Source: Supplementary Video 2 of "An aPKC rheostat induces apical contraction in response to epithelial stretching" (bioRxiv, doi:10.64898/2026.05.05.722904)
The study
The authors use the follicle cells, the epithelium surrounding the germline cyst (nurse cells and oocyte) in Drosophila egg chambers, to test what happens when aPKC activity is reduced by different amounts. The apical side of the follicle cells faces the germline.

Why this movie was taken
It follows a whole living egg chamber, cultured ex vivo, during partial aPKC inhibition. The egg chamber is homozygous for aPKCas, an analogue-sensitive aPKC allele that can be blocked by the ATP analogue 1NA-PP1. The caption gives the treatment as 1 µM 1NA-PP1, but the label in the frames says 10 µM CRT90, another aPKC inhibitor; which was used is unclear. Greyscale is CellMask, which labels cell outlines. Single panel, 10 frames; the caption gives 1 frame per minute for 10 minutes. No clock is printed, and the delay between drug addition and the first frame is not stated. Scale bar 10 µm.

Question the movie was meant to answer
Do the follicle cells, or the egg chamber as a whole, change during partial aPKC inhibition, and if so how, where and when?

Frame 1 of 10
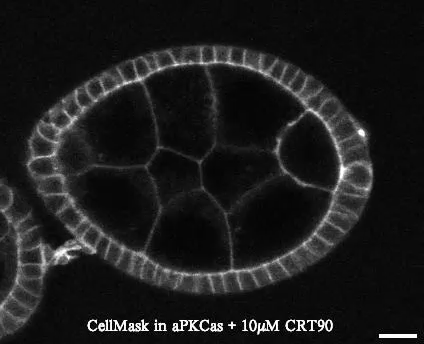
This is a *Drosophila* egg chamber in which a single-layered follicular epithelium wraps a germline cyst of large nurse cells with the oocyte at the posterior; the stalk to the neighbouring chamber attaches to the anterior half. The follicle cells point their apical surfaces inward at the germline and their basal surfaces outward at the basement membrane, so the sheet must stay sealed while the growing cyst stretches it. aPKC, acting with Par-6 at the apical domain, normally excludes lateral proteins such as Lgl and positions Bazooka near the junctions. In other work it also restrains apical actomyosin: blocking analogue-sensitive aPKC makes egg chambers constrict within minutes, while chambers with normal aPKC do not respond [PMC6361133]. Partial inhibition therefore tests whether polarity, cell shape or force balance is most sensitive to lost activity.

For now the epithelium is intact. Cuboidal cells, tallest at the poles (about 8 µm behind the oocyte, 4-5 µm on the flanks), form an unbroken monolayer with distinct lateral membranes standing nearly upright, and their apical surfaces follow the germline smoothly. CellMask is strongest along this interface, probably because follicle-cell and germline membranes lie together there. The rounded cell at the posterior pole, tapering to a very bright apical tip, is probably a polar cell, one of the pair that marks each pole [PMC5805408]. Mitosis is less likely: the chamber is about 90 µm long, roughly stage 6-7, when follicle cells have already stopped dividing [PMC4702167]. Because the drug may already be acting, this is a starting point rather than an untreated baseline.

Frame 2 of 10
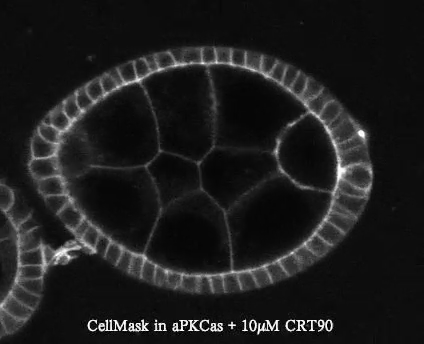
The epithelium holds together through this minute, with at most a hint that its force balance is shifting. The posterior follicle cells' apical surface lies roughly half a micrometre closer to the germline while their basal edge stays put, so these cells look marginally taller and the oocyte slightly narrower. The anterior end also sits slightly inward. On the posterior flank opposite the stalk, the lateral membranes lean a little more, apical ends toward the posterior pole. If the trend continues, it could mean the follicle cells are beginning to constrict apically as aPKC's restraint on actomyosin weakens. A shift this small could equally come from slight drift or a change of focal plane, so it is not yet evidence of contraction.

Polarized architecture shows no visible failure: the cells remain a single layer, lateral membranes still reach the apical interface, and no gap opens. Nurse-cell and oocyte boundaries also persist. The presumed polar cell keeps its rounded body and bright apical tip.

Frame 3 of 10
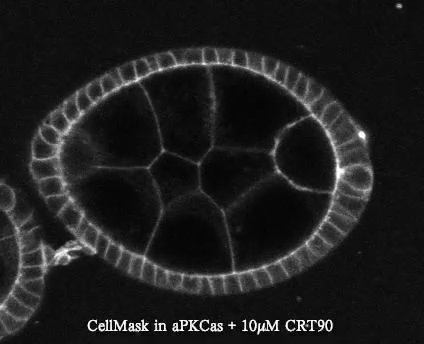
The follicle cells flanking the oocyte begin to lean, their apical ends drawn toward the posterior pole. On the flank opposite the stalk the lateral membranes tip from about 10° to about 22° away from upright, and on the other side they start to tip the opposite way, so apical surfaces on both sides converge on the pole while basal ends lag. This is a shear within the cells, which whole-chamber drift cannot produce, although a focal shift could contribute.

The egg chamber's germline also begins to shorten along its anterior-posterior axis. The apical surfaces at the two poles move toward each other by a few tenths of a micrometre each, and nurse-cell junctions from both ends converge on the middle. The oocyte bulges further into the nurse cells while its contact with the posterior follicle cells shortens by about 4%, so the earlier impression of a narrowing oocyte does not continue. One explanation is that posterior follicle cells have begun to contract apically, pulling in neighbouring surfaces and squeezing the soft, nearly incompressible germline; without a myosin marker this remains a guess.

The monolayer remains sealed with its lateral membranes distinct, so any mechanical change precedes visible loss of epithelial architecture.

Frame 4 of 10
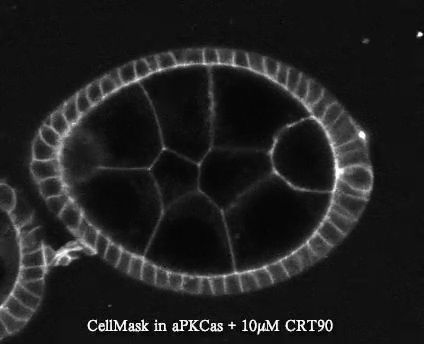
Both poles keep pressing gently inward, so the trend has now lasted three intervals and is less likely to be flicker. The follicle cells' apical surface behind the oocyte moves about 0.3 µm further toward the germline while their basal edge holds still, making these cells a little taller. The anterior apical surface and the nearest nurse-cell junctions advance by a similar amount, so shortening is shared between the two ends. The oocyte's contact with the follicle cells shortens by about 4% more, as its two corners draw together, and its front pushes further into the nurse cells. Cells on both sides of the posterior pole lean a little more, apical ends toward it.

This fits slow apical contraction, with the oocyte yielding by changing shape rather than volume. Probably weakened aPKC activity is letting apical actomyosin pull harder, but neither tension nor myosin is visible. A membrane seen face-on near the anterior end becomes more extensive, so some tilt or focal drift may contribute.

The follicular monolayer remains sealed, and the presumed polar cell at the posterior pole keeps its shape.

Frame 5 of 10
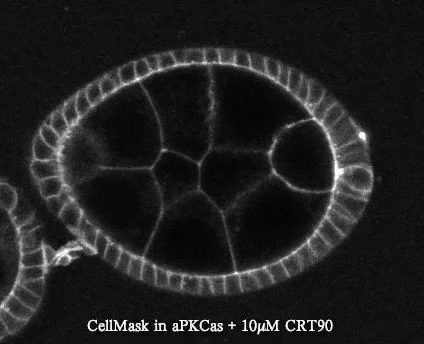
The oocyte is rounding up against the nurse cells as its attachment to the posterior epithelium keeps shrinking. Its two corners draw together again, shortening the contact by about 4%, while its front advances slightly and its lateral membrane bows outward. Follicle cells contracting apically beneath it would gather that contact and displace cytoplasm forward, so this continues to favour a slow, directional pull. Greater cortical tension in the oocyte itself could also round it, but it would not by itself explain why follicle cells well beyond the contact lean further, now about 30° on the flank opposite the stalk, with their apical ends toward the pole.

The posterior apical surface moves very little and the basal edge holds, so contact shortening is now clearer than further cell heightening. At the anterior, the apical surface and a nurse-cell junction again shift slightly inward, consistent with mild shortening of the germline. Small CellMask-bright spots near the apical ends of follicle cells beside one oocyte corner may be membrane crowding, but need to persist.

The monolayer stays sealed, and the presumed polar cell is unchanged.

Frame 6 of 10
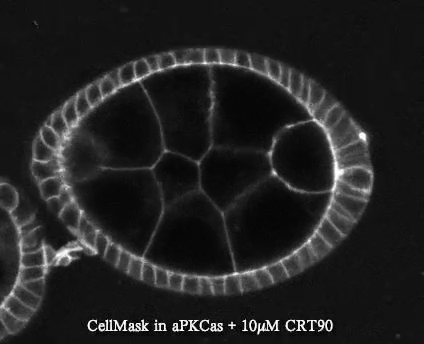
The clearest change now is at the anterior pole, where the follicle cells' apical surfaces are becoming uneven. The CellMask-rich interface with the nurse cells, fairly continuous a minute ago, breaks up into bright patches near the apical ends of neighbouring cells, and some lateral membranes at the pole no longer reach it in this plane. A small closed profile, faint a minute ago, lies on the apical side toward the stalk. The outer edge of these cells and the nearest nurse-cell junctions move slightly toward the middle. Apical contraction could do this by crumpling excess membrane and drawing the pole inward, probably as falling aPKC activity lets actomyosin pull harder. The hazy, face-on nurse-cell membrane here means the focal plane grazes tilted surfaces, so a small focal shift could also make the interface look patchy; persistence would argue against that.

At the posterior, the oocyte's contact and the follicle-cell height barely change, so shortening there has slowed, although cells on the flank opposite the stalk still lean further toward the pole. No clear gap opens around the germline.

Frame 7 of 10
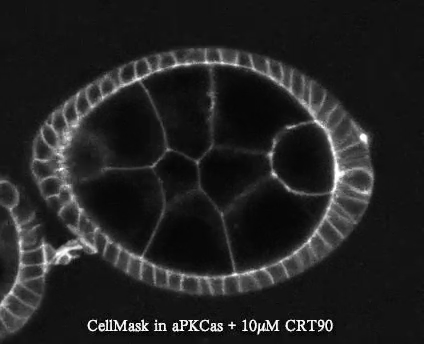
The anterior follicle cells' apical surfaces keep roughening, so the patchiness of a minute ago was not a one-frame flicker. The interface with the nurse cells now breaks into short CellMask-rich folds and spots near the apical ends of neighbouring cells, while their basal outline hardly moves. If apical actomyosin is shrinking these surfaces, excess membrane would crumple this way; detachment from the germline or membrane internalization could look similar, and the tilted surface here still limits the reading. The small closed profile on the apical side, toward the stalk, also persists; it could be an obliquely cut cell, an apical protrusion or early layering.

The germline continues to be compressed along its long axis. The two junctions bounding one edge of the small central nurse cell draw closer, shortening that edge by roughly 8-9%, which fits force transmitted through connected nurse cells rather than drift of the whole chamber.

The posterior is nearly steady: the oocyte's contact and follicle-cell height scarcely change, and the leaning of the flanking cells slows, so activity now looks stronger anteriorly. The outer epithelium shows no clear break.

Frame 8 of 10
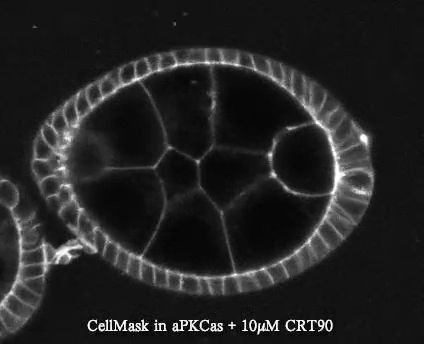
The anterior half of the germline is still being displaced toward the middle while the posterior has nearly stopped moving. The nurse-cell junctions nearest the anterior pole step about 0.3-0.5 µm further inward, while the oocyte's front and its contact with the follicle cells hold almost still. This favours a push or pull that now acts mainly from the anterior. The patchy CellMask signal at the anterior cells' apical ends persists for a third frame and looks coarser, as if small folds were merging. That fits continuing apical shrinkage, probably driven by actomyosin, though a tilted view or membrane uptake remains possible. The small closed profile beneath these cells' apical side is now sharply outlined, so the anterior layer is less certainly single there.

At the posterior pole, CellMask-rich membrane continues to build up along one lateral side of the presumed polar cell, brightening a streak that was already growing. This could be crowding against a neighbour, or membrane of its partner polar cell coming into the plane; dye signal is rising across the posterior epithelium too. Elsewhere the monolayer stays sealed.

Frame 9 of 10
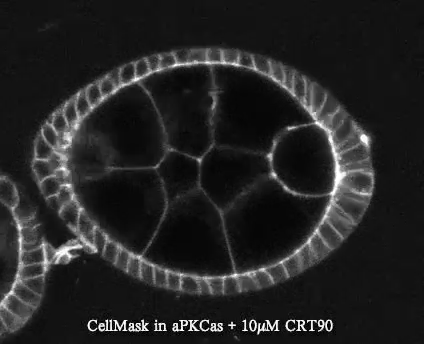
The germline keeps shortening from the anterior end, at about the pace of the previous minute. The nurse-cell junctions nearest the anterior pole move another few tenths of a micrometre, up to about half, toward an oocyte whose front and posterior contact hold still, and the anterior apical surface advances with them. The edge between the central nurse-cell junctions shrinks only slightly, so more of this minute's movement is passed along the chain of nurse cells than taken up in that one edge.

Beside the oocyte's corner opposite the stalk, the follicle cells' lateral membranes look more crowded, with CellMask-rich spots near their apical ends, although their lean no longer increases. Apical narrowing could crowd membrane there, but overlapping cells in a shifted focal plane could look the same.

The boundary between two nurse cells turns wavier, and a short crossbar on it, already faintly present, lengthens. A ring canal or membrane fold may be coming into view, or the boundary may be slackening as compression removes tension.

The streak along the presumed polar cell dims somewhat but does not disappear. Anterior apical patchiness persists, and the outer epithelium stays sealed.

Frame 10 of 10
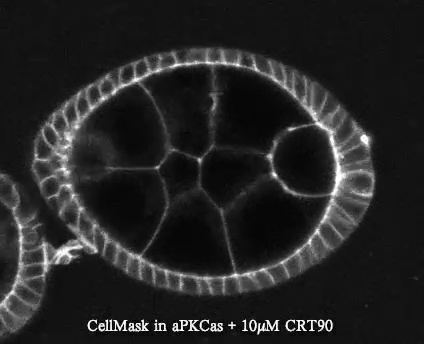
The egg chamber ends the movie under mild, slow deformation rather than collapse. The nurse-cell junctions nearest the anterior move slightly further toward the middle, while the oocyte's front and its posterior contact hold almost still, so the late shortening remains mainly anterior. The follicle cells there keep their beaded, CellMask-rich apical ends, which by persisting for five frames argue against flicker, although the tilted view still cannot separate folding from membrane uptake or partial detachment. The closed profiles on their apical side persist too, so a single layer is no longer certain there.

The crossbar on the nurse-cell boundary persists and shifts slightly along it, which suits a ring canal or membrane fold better than simple slackening.

Over these nine minutes the outer epithelium stays continuous, while cells beside both poles have come to lean with their apical ends toward the nearer pole: about 40° on the posterior flank opposite the stalk, against almost upright at the start. Their apical surfaces have been gathered toward the poles while the basal ends lagged. Partial aPKC inhibition probably shifts apical force balance before architecture fails. Other work saw the same kind of constriction only when aPKC was sensitive to the drug [PMC6361133], but without a myosin marker or an untreated chamber, neither contractility nor the drug's role is established in this movie.

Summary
The follicular epithelium encloses a soft germline, so changes in follicle-cell shape can deform the nurse cells and oocyte. aPKC normally maintains the apical domain and, in other work, restrains apical actomyosin [PMC6361133, PMC8282337]. At 0 min the cells form a smooth monolayer with nearly upright lateral membranes. From the first minutes the apical surfaces of both poles move inward together. Over about 5 min the posterior apical surface advances 1-1.5 µm over a nearly still basal edge, the oocyte rounds, and its follicle-cell contact shortens by about 14%; then the posterior settles. The anterior keeps advancing, and from about 5 min its apical surfaces become beaded with CellMask-rich membrane; by 9 min they have moved 2-3 µm, against about 1.3 µm at the basal edge. The germline shortens by about 4-5%, while the chamber's outer length changes by less than 1%. Throughout, cells beside the poles lean with their apical ends toward the nearer pole, reaching about 40° on the posterior flank opposite the stalk. On that same side, the mid-flank apical surface stretches by about 12% and its cells thin by a similar fraction. The rounded cell at the posterior pole is probably a polar cell and does not divide. Apical contraction concentrated at the poles probably drives these changes, but tilt or focal drift could contribute.

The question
The movie answers largely in shape, not in cause. The follicle cells and the whole chamber change: both poles lengthen apicobasally, apical surfaces are gathered toward the poles, the flank opposite the stalk is stretched, the germline shortens, and the oocyte rounds. The posterior change is mostly complete by frame 6; the anterior advance runs throughout, with roughening from frame 6 onward. The outer epithelium stays continuous. However, small enclosed profiles at the anterior apical side, clear from frame 6, could be oblique sections, apical protrusions or early layering, so an intact monolayer is less certain there. Increased apical contractility is not shown here but has outside support. In other work, chambers with analogue-sensitive aPKC constricted within minutes of 1NA-PP1 while chambers with normal aPKC did not [PMC6361133]. In a companion Myosin-GFP movie of a CRT90-treated chamber, apical signal near the posterior pole nearly doubles in 11 min but changes little on the flanks. In a companion movie with an aPKCas clone at the anterior, the clone's apical surface crumples while non-mutant cells elsewhere stay smooth. Without an untreated homozygous chamber, a myosin marker or a known drug-addition time, cause and onset remain unresolved for this chamber.

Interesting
1. Apical surfaces converge on the poles while the flank opposite the stalk stretches. All cells may contract, with the poles winning, perhaps because JAK-STAT signalling from the polar cells already makes the poles more contractile [PMC5805408]; softer polar basement membrane or curvature may also contribute. I am confident in the pattern, less in its cause. Myosin and E-cadherin imaging in three dimensions, with regional laser cuts and vehicle controls, would test it.

2. The germline shortens by 4-5% but widens by only about 1% in this plane, less than a constant volume would need. It may bulge out of plane or lose volume, or the chamber may tilt. Confidence is low; whole-chamber volume measurements would decide.

3. The oocyte's corner opposite the stalk travels much further than the other (almost 4 µm against about 1 µm), on the side where follicle cells lean most. Uneven apical contraction could drag it along with the leaning cells, or the oocyte cortex could contract by itself, though that would not readily tilt follicle cells beyond the contact. I am fairly confident of the asymmetry, but one chamber cannot show that it is general. Inhibiting aPKC or myosin only in follicle-cell clones or only in the germline, across many chambers, would separate these.

